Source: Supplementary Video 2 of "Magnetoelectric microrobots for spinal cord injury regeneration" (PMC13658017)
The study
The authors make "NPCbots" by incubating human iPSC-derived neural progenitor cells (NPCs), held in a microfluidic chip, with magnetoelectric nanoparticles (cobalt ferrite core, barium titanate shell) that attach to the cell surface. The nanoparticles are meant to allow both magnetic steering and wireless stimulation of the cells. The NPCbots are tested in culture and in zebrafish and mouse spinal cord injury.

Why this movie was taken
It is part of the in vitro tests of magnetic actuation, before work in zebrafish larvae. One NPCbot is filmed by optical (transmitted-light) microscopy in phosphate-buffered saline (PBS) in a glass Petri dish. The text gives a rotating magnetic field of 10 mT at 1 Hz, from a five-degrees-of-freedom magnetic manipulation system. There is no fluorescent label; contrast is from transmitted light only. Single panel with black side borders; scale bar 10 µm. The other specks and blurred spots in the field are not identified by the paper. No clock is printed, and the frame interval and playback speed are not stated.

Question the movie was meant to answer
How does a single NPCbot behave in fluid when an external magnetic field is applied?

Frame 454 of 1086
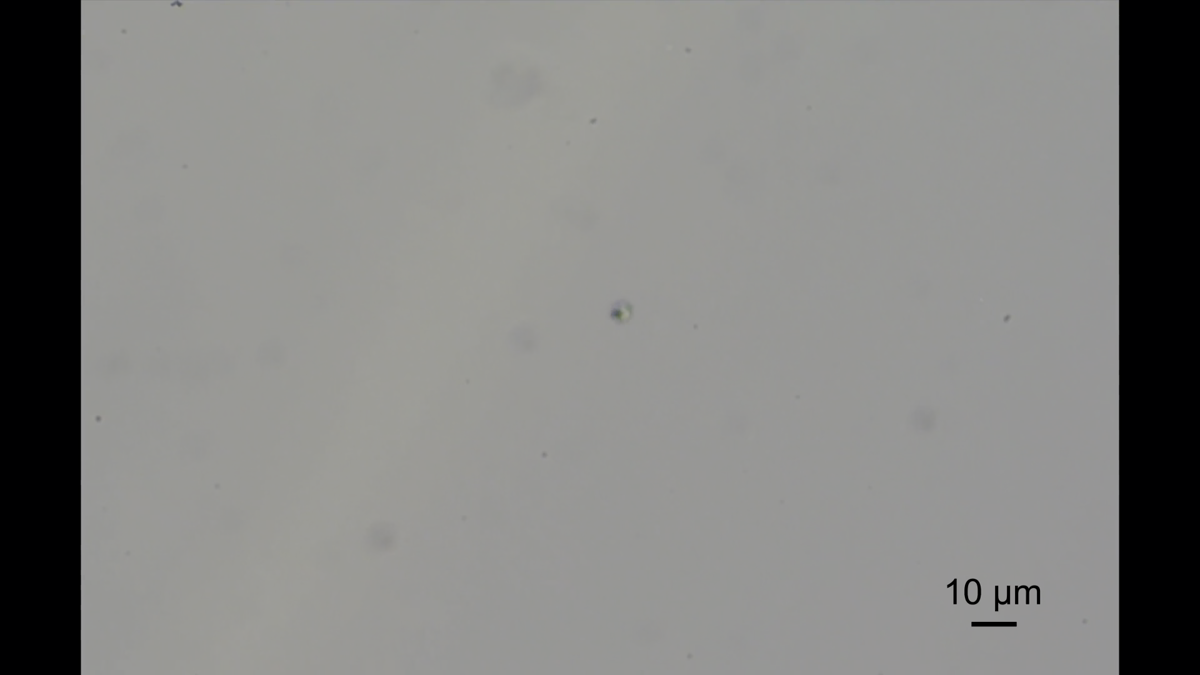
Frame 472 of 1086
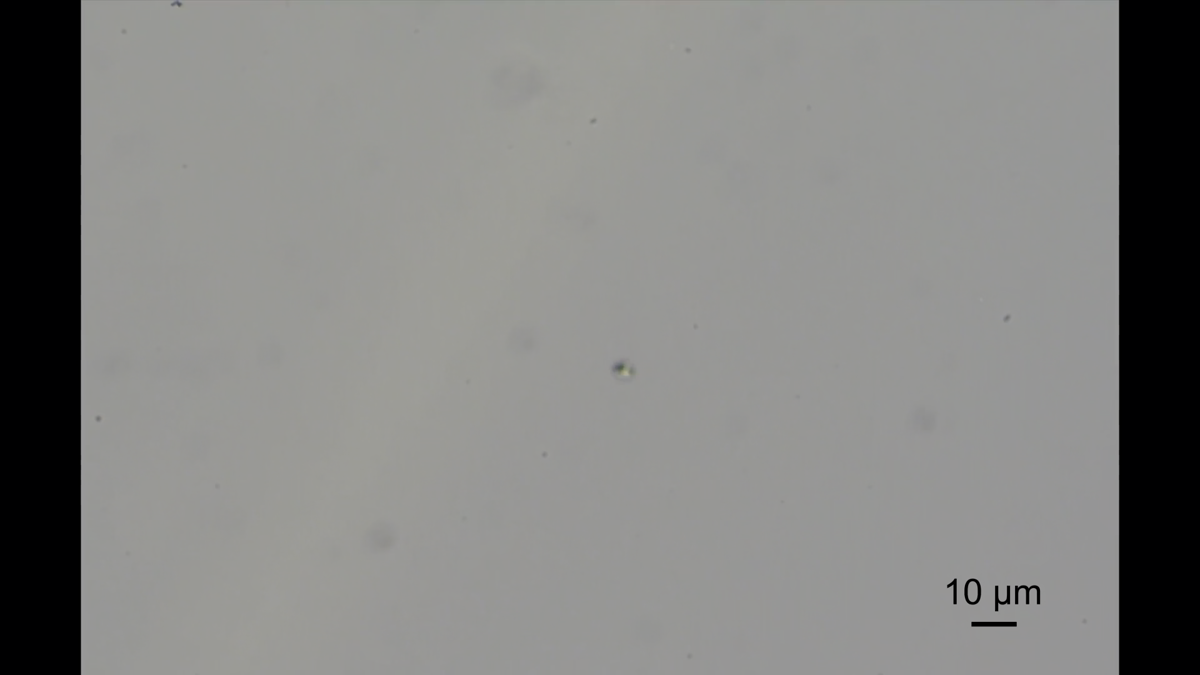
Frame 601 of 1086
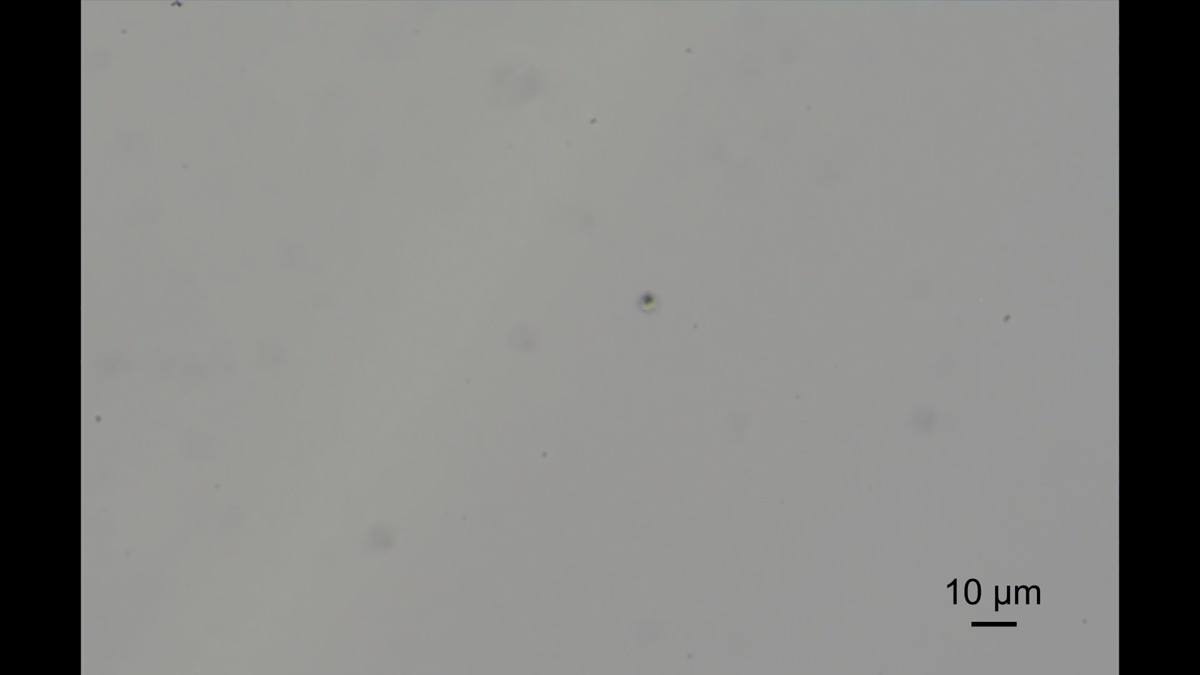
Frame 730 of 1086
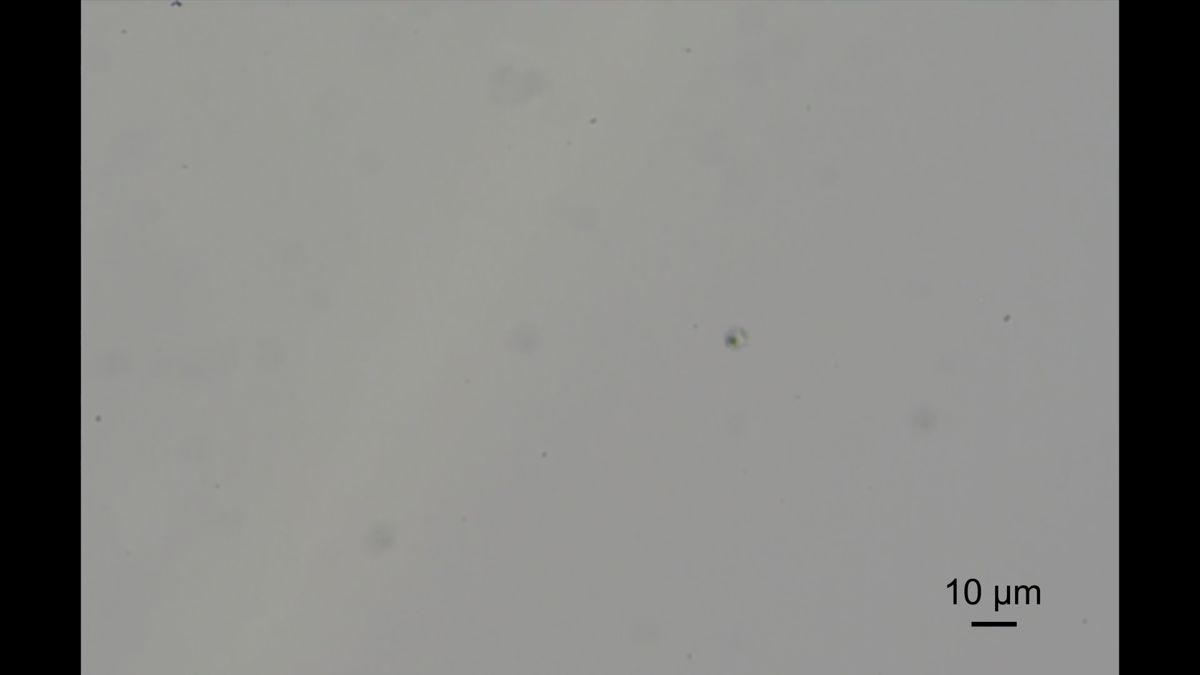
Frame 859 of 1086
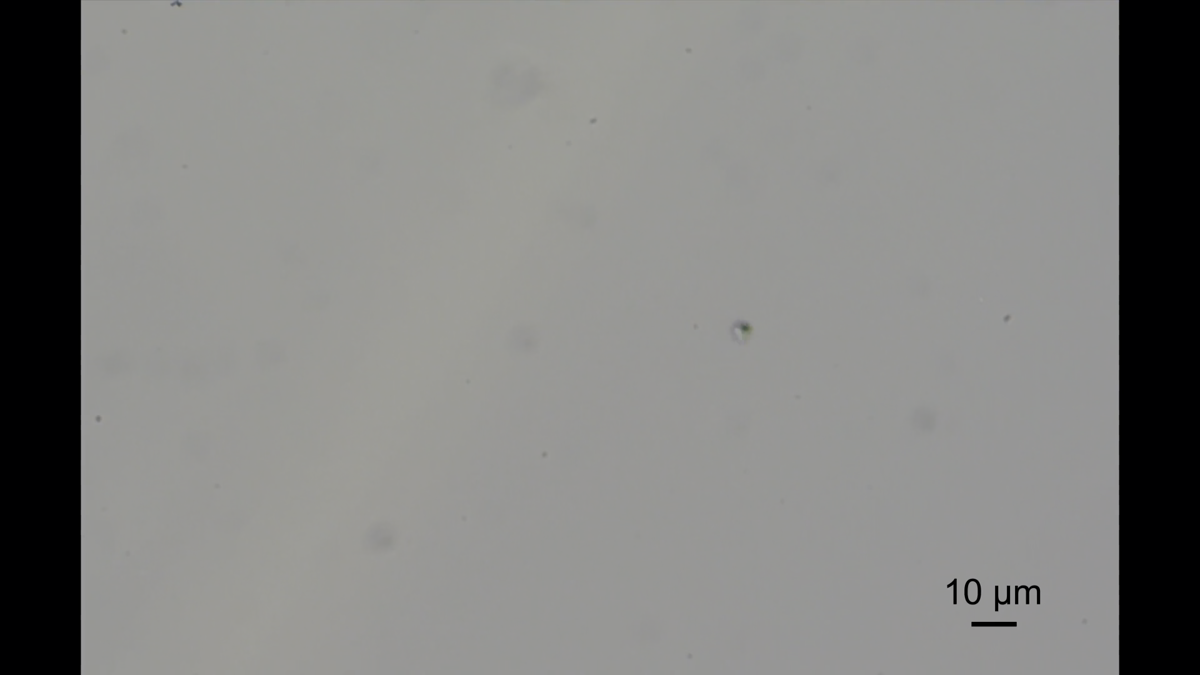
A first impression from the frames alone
Gain per turn may depend on whether the dark patch rolls on the flank or on the equator. The notes leave the fast/slow heading bias unexplained, but body attitude changes with it. On all three fast runs (406-517, 683-781, 973-1071) the patch ends up on one flank. On the slow opposite runs it sits at or migrates to the middle. Pace also changes within a run. After the reversal near 517, pace between sheet frames falls from roughly 0.55 µm per frame (525-554) to 0.44 (554-584) and about 0.39 (584-613), while the patch moves from flank to middle; it recovers slightly by 643. After 781, pace falls from about 0.52 (790-819) to 0.47 (819-848) as the patch works inward. My inference is that an equatorial particle cluster passes between cell and glass every turn, lifting or dragging the body, whereas a flank cluster does not. Heading is confounded with attitude, and two stretches disagree: after frame 146 the cell creeps while the patch hugs the flank, and after 907 it is slow from the start although the patch begins on a flank.

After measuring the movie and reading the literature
Rolling pace tracks heading more than patch position
One magnetically rolled cell moved about 40% further per turn on all 3 runs down the screen than on 5 runs up it, even when its dark patch sat in the same place, so patch position does not explain that difference, though it may have a smaller effect that this movie cannot settle.

The first reader proposed that this rolling cell gains less ground per turn when its dark patch, presumably the particle cluster, passes under the equator, and that this explains fast and slow headings. I tracked cell and patch through every kept frame.

The test that would decide it, setting the patch beforehand and viewing the gap from the side, cannot be made here. What can be tested is whether patch latitude explains pace once heading is fixed. The answer is: not for the heading bias; for a smaller effect, unresolved.

The patch turns once in six file frames on all legs but the shortest, so pace reflects gain per turn. All 3 down-screen runs gain more (16.4-17.9 px a turn) than all 5 up-screen runs (11.2-13.8; p=0.036 by run). Down runs end with the patch on a flank and up runs with it further in, so pooled gain and latitude correlate.

But 2 of the 3 down runs begin elsewhere and carry the patch through the equator, with gain as high there as later (17.5 v 17.6 px). At matched latitude, down runs still exceed every up run, both at the equator and on the flank. Heading accounts for 58% of per-turn variance, and latitude adds about one point.

Several results go against a flat denial. Only four down turns are equatorial, leaving room for an effect of up to 1.8 px. Within up runs the slope of gain on latitude is positive in 4 of 5, and pace does not change before the patch moves. In the run after 517 both fall together over the first turns. Latitude there is tied to time since reversal, and the two cannot be separated. Part of the fall as first read is two isolated lurches of about 7 px, which may be slips or cut frames.

The cause of the heading bias is untested. Uniform drift down the screen fits the speeds, but rightward runs veer above their roll direction, and little drift is seen when rotation stops. In Video 3, 24 of 29 cells went faster under the up arrow than the down arrow, the opposite sign, with time confounded.

The paper presents the clip as path-following. The text passages, captions and supplement I read analyse none of this; the image of Extended Data Fig. 1 could not be opened. The nearest work opened, PMC10290129, names body inhomogeneity as a possible reason for imperfect rolling. I judge the proposed explanation of the heading bias to be a confound, in one cell.

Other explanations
1. Equatorial cluster passes between cell and glass each turn and causes the heading bias. For: pooled rho 0.48; U3 decline. Against: matched-latitude gap; D2 and D3 cross the equator with no visible slowing; U5 is 12.8, 10.0, 12.8 px at its most flank-ward. As main cause of the bias: about 7%.
2. A smaller latitude effect on up runs only, added to heading. For: slope positive in 4 of 5 up runs. Against: U5 slope -0.02; latitude is tied to time since reversal (r=0.74) and its slope falls to 0.36, interval -0.17 to 1.74, once a transient is included. About 15-20%.
3. A transient after reversal in which pace and latitude both relax. For: the U3 link is absent after its first four clean turns (rho -0.06). Against: its own coefficient is also uncertain (0.73, -0.35 to 2.59); D, R and U1 runs show no clear decay. As cause of the up-run residual: about 40%.
4. Uniform drift (flow, tilt, constant pull) down the screen. For: speeds. Against: on 3 of 3 settled rightward runs the path lies above the patch-measured roll direction by 7-11 degrees, not below; only about 0.1 px/frame of drift once rotation stops at 1073-1085, against about 0.4 needed. The roll estimate may be biased and the resting cell may adhere. About 15%.
5. Place-dependent drag: up and down runs share nearly the same columns and interleave in time. About 5%.
6. Playback change: period steady. The lurches could be cut frames or slips; unresolved.

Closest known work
Nearest: PMC10290129 (passages opened): Janus microrollers whose efficiency departs from sphere-near-wall theory; roughness, body inhomogeneity and Janus structure are proposed reasons. Same: imperfect rolling of an unevenly coated sphere. Differs: no gain against cap latitude or by heading in the passages read.
PMC9586970 (passages opened): slipping coefficient against frequency and confinement.
PMC10591291 (passages opened): red cells with attached magnetic beads rolling at 10 mT; bead latitude not tested there.
PMC9321327 (passages opened): snowman rollers steered along letters; path distortion attributed to body deformation, and a body realigning to a new dipole orientation.
PMC7615227 (passages opened): magnetically loaded stem cells steered with an MFG100; no per-turn analysis.
Left as new: only the unproven up-run association.

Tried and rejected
Pooled correlation as evidence (confounded with heading). Per-turn p values for up v down (0.0001) set aside because turns are not independent; run-level test used. Second patch definition: r=0.97, same result. Removing lurch turns: U3 rho 0.52 to 0.40. Within-run circular shift: up passes, right and down do not (p about 0.5-1.0). Lead/lag: no sign of pace changing first. Roll-rate change: none. Uniform drift: disfavoured, not excluded. First tracking run crashed on the blank opening frame and was rerun from frame 55. Searches returned no direct match.

